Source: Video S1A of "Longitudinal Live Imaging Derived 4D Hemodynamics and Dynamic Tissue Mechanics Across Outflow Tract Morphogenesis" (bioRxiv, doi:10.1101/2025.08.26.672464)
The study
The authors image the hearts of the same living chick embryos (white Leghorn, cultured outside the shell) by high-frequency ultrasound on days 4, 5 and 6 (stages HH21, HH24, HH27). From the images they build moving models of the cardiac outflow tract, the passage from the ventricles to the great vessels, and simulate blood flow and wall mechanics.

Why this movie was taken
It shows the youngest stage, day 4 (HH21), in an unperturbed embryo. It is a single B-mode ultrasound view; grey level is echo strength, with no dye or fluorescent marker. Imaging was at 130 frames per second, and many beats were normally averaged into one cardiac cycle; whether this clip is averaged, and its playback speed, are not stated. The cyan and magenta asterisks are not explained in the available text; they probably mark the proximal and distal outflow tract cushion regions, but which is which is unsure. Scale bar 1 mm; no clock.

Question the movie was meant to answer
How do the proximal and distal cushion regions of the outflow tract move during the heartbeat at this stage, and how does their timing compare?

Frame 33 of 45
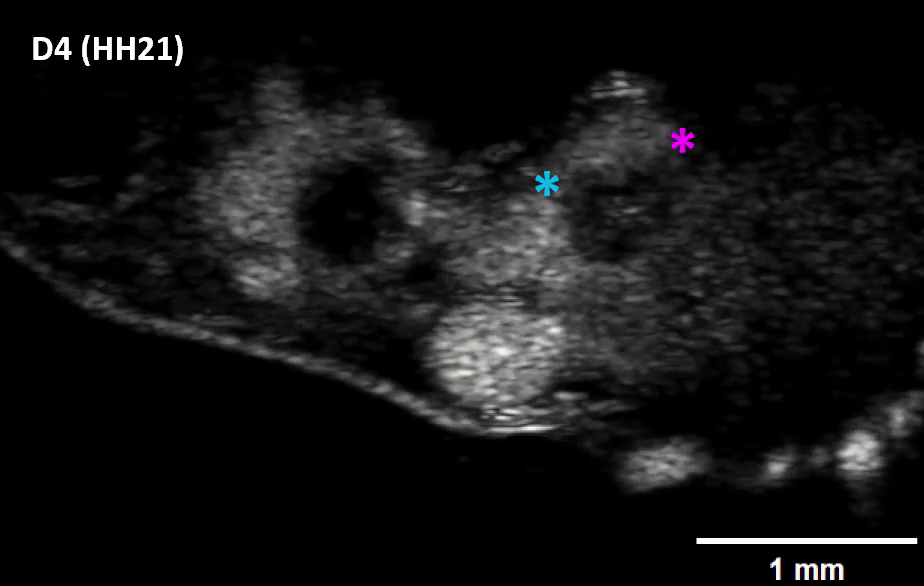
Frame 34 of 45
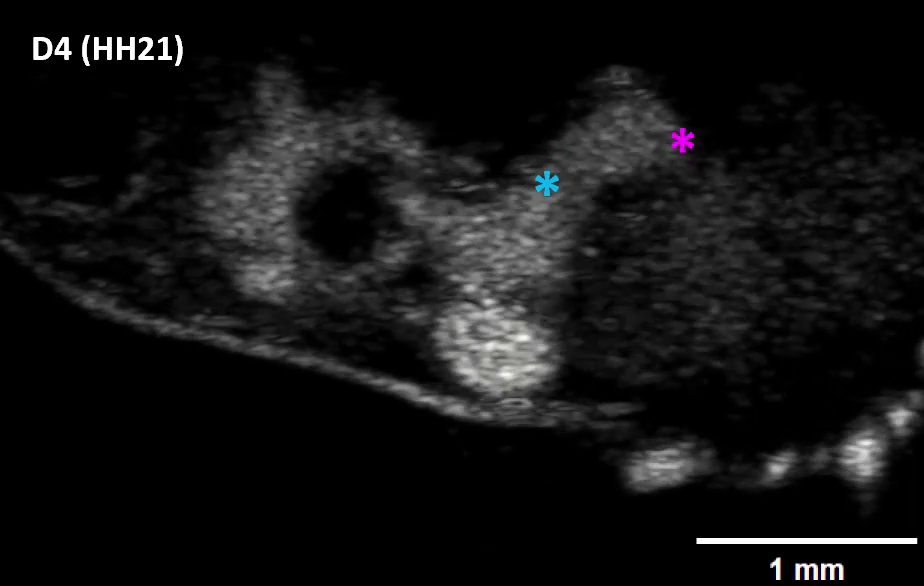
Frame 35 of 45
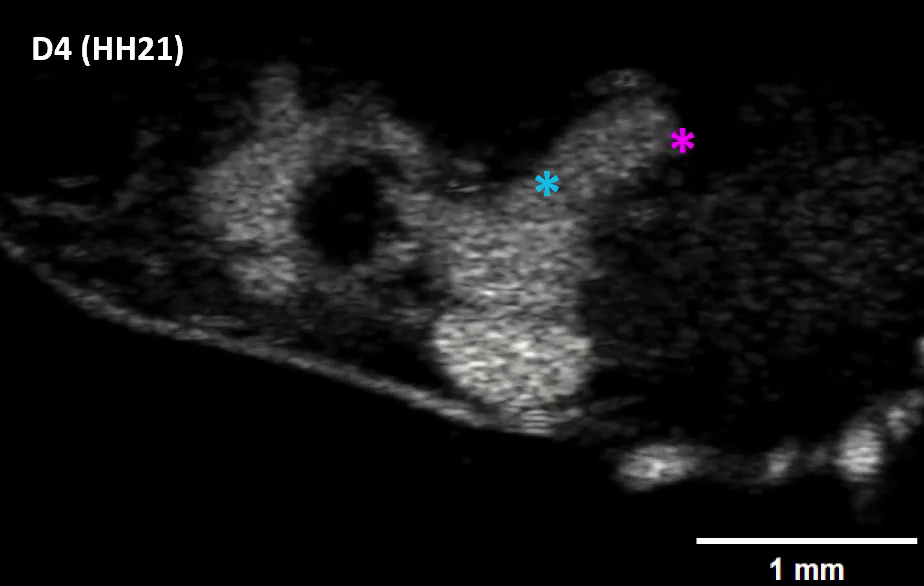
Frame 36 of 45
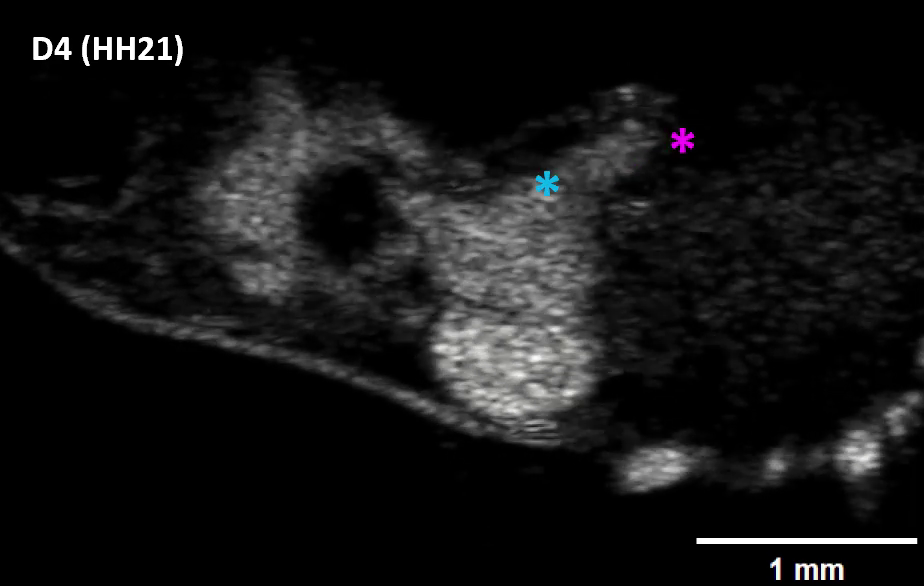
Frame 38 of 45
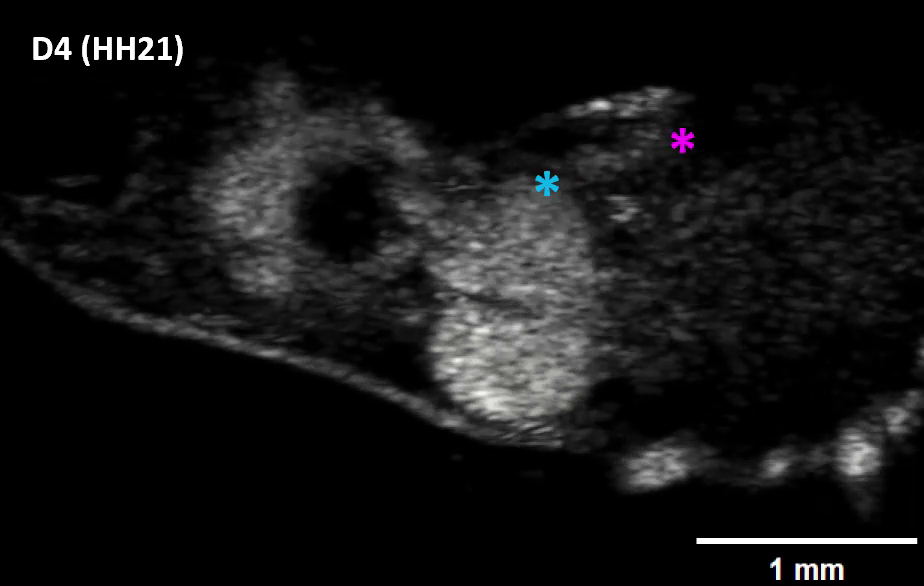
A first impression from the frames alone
The tract seems to open before the probable atrium has finished emptying, so early filling may come from relaxation or atrial push rather than ventricular ejection. Seen: at frame 39 the strand in the limb broadens and the outer wall eases outward while the rounded region is still full (about 0.75 mm). At frame 33 the limb carries speckle while the rounded region is still about 0.6 mm wide. At frames 21 and 40 the rounded region is smaller still (about 0.5 mm), with the limb open. Inference: folding the replay on a beat of about 6.3 steps orders these as 39, 33, 27, then 21/40, then 34. The notes call the atrium-tract delay hidden, but this order suggests that lumen opening begins before the atrial minimum. Diffuse speckle, possibly ventricular blood, is strongest at frames 33 and 27, inside that interval. Without leaflets, sleeve relaxation or atrial pressure passing through a soft ventricle could part the cushions first, with ejection following. Caveats are a single replayed beat, unproven chamber identities and possible tilt.

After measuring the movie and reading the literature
Heart outlet opens while the atrium still empties
In one replayed ultrasound beat of a day-4 chick embryo heart the outlet next to the ventricle is largely open before the atrium reaches its smallest size, and in one day-6 beat it begins to open with the atria still full or nearly full; what causes the opening was not tested.

The early heart has no valve leaflets; pads of jelly, the cushions, close its outlet. Does that outlet reopen during filling, or only when the ventricle ejects? The first reader thought that at day 4 it opens before the atrium is empty. The order is real in the one beat shown. The cause is untested: there is no ECG, Doppler, pressure or unaveraged volume.

The movie replays a stored loop, probably 6.3 frames per beat. The authors' Fig. 1F labels the round region as atrium and the marked sites as proximal and distal cushions. Folding gives the reader's order. At frame 33 the limb has regained 69% of its brightness range while the atrial rim has lost about 42%; at frame 27 the values are 90% and 74%; the atrial minimum comes at 21/40. Ventricular-side speckle peaks at 27, then falls as the limb widens and the atrium refills, as filling followed by ejection would look. Against a strong reading, the two curves overlap so closely that neither can be said to start first, frame 39 shows hardly any widening, and the limb dips at 21/40. Beat averaging could blur frames 33 and 39; the order survives a threshold-free measure.

The day-6 movie adds one more beat, passed three times. In frames 13 and 19 the tract is opening with the atria undiminished and the ventricle dim. In frame 25 it is opening with atria 9-12% smaller, which weakens the claim that opening always comes first. In frames 14 and 20 the atria are smallest and the ventricle bright. This speaks against atrial push as the sole cause at that stage; relaxation, perhaps with blood returning from the arteries, fits better but is inferred. The day-5 movie skips the first part of atrial emptying and cannot decide. The count is therefore 1 of 2 comparable movies.

The paper states the proximal-distal order and shows open proximal cushions beside large atria at day 6, but I found no statement on atrial timing. The nearest study, of HH25 hearts, holds that the tract is collapsed in diastole. Others mention end-diastolic retrograde flow or brief backflow. An outlet not sealed in diastole is thus a known kind; its timing against the atrium is the new detail.

Deciding test: the original 130 frames per second data in several embryos with Doppler at the atrioventricular canal and proximal tract. No flow or reversed flow at first opening, before ventricular contraction, would support relaxation; forward flow at first opening would refute it.

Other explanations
1. Ventricular ejection had already begun during the last part of atrial emptying (20%). For: no ejection marker exists. Against: ventricular-side speckle rises during opening (0.26, 0.83, 1.00 at frames 39, 33, 27), and HH27 opening starts with a dim ventricle. Echo brightness is only an indirect sign of filling.

2. Averaging blur or sampling (15% as a full account). The authors average many beats per phase, so misaligned beats could combine an open limb with a full atrium. For: frame 33 is best fitted by 27 plus 39 (weight 0.47), better than by any single frame (157 against 256), and frame 39 is dim and blurred. Against: the residual stays large; order holds with mean and squared intensity; frame 27 has a 90% open limb with the disk still above minimum. Unaveraged data were not available to settle it.

3. Through-plane motion (10%). For: the bright column between distal region and disk shrinks with the disk, so its identity is unsure. Against: strand and outer arc are seen in both states; a similar order appears in another plane and stage.

4. Backward refilling from the arteries together with relaxation: compatible with the best explanation. For: at HH27 frames 13, 19 and 25 the distal region opens too while the ventricle is dim, and end-diastolic retrograde velocity at the proximal tract is reported. Direction cannot be read from B-mode.

(Percentages are not exclusive.)

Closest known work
Nearest: PMC6889516 (opened at passages), HH25 chick, same ultrasound and averaging. Same: atrial contraction coincides with ventricular relaxation; ventricular systole then drives outflow. Differs: it says the outflow tract is collapsed in diastole so that filling comes only from the veins. Left as new: in one HH21 and one HH27 beat, the proximal tract reopens before the atrium is empty.
PMC8298253 (opened at passages): Doppler at the proximal tract, HH25 and HH28; mentions retrograde velocity at ventricular end-diastole. Same: suggests a tract not sealed at end-diastole. Differs: no cushion imaging against atrial size.
PMC6463052 (opened at passages): HH13-18 OCT; all embryos show some brief backflow, shrinking with stage. Differs: earlier stages, atrium not timed.
PMC3402486 (opened at passages): HH18 OCT; wall opening with blood flow, tract contraction limits diastolic backflow. Differs: no atrial timing in the passages read.
PMC7403774 (abstract only): mouse tubular heart pumping.
No opened passage states proximal opening during atrial emptying; seven searches make absence weak evidence.

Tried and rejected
Frames 13-15 of the HH21 movie in the fold: rejected, out of phase after the freeze. Thresholded disk area alone: rejected, biased upward in blurred frames and merged with ventricular speckle (frame 33 maximum width 0.86 mm); replaced by rim intensity. Two-frame mixing as sole cause of frame 33: large residual. Two-step filling from the limb dip at 21/40: too few samples to claim. First S1C atrial box was too tight and mixed regions; redrawn. Bright column as distal tract: not used, as it shrinks with the disk. HH24 as a repeat: rejected; at frame 26 the lower atrium has already lost over 90% of its range. Frames 24-26 of S1C as a full second copy of 18-21: rejected; the atria are about a tenth smaller in 25 and no frame there catches the atrial minimum.

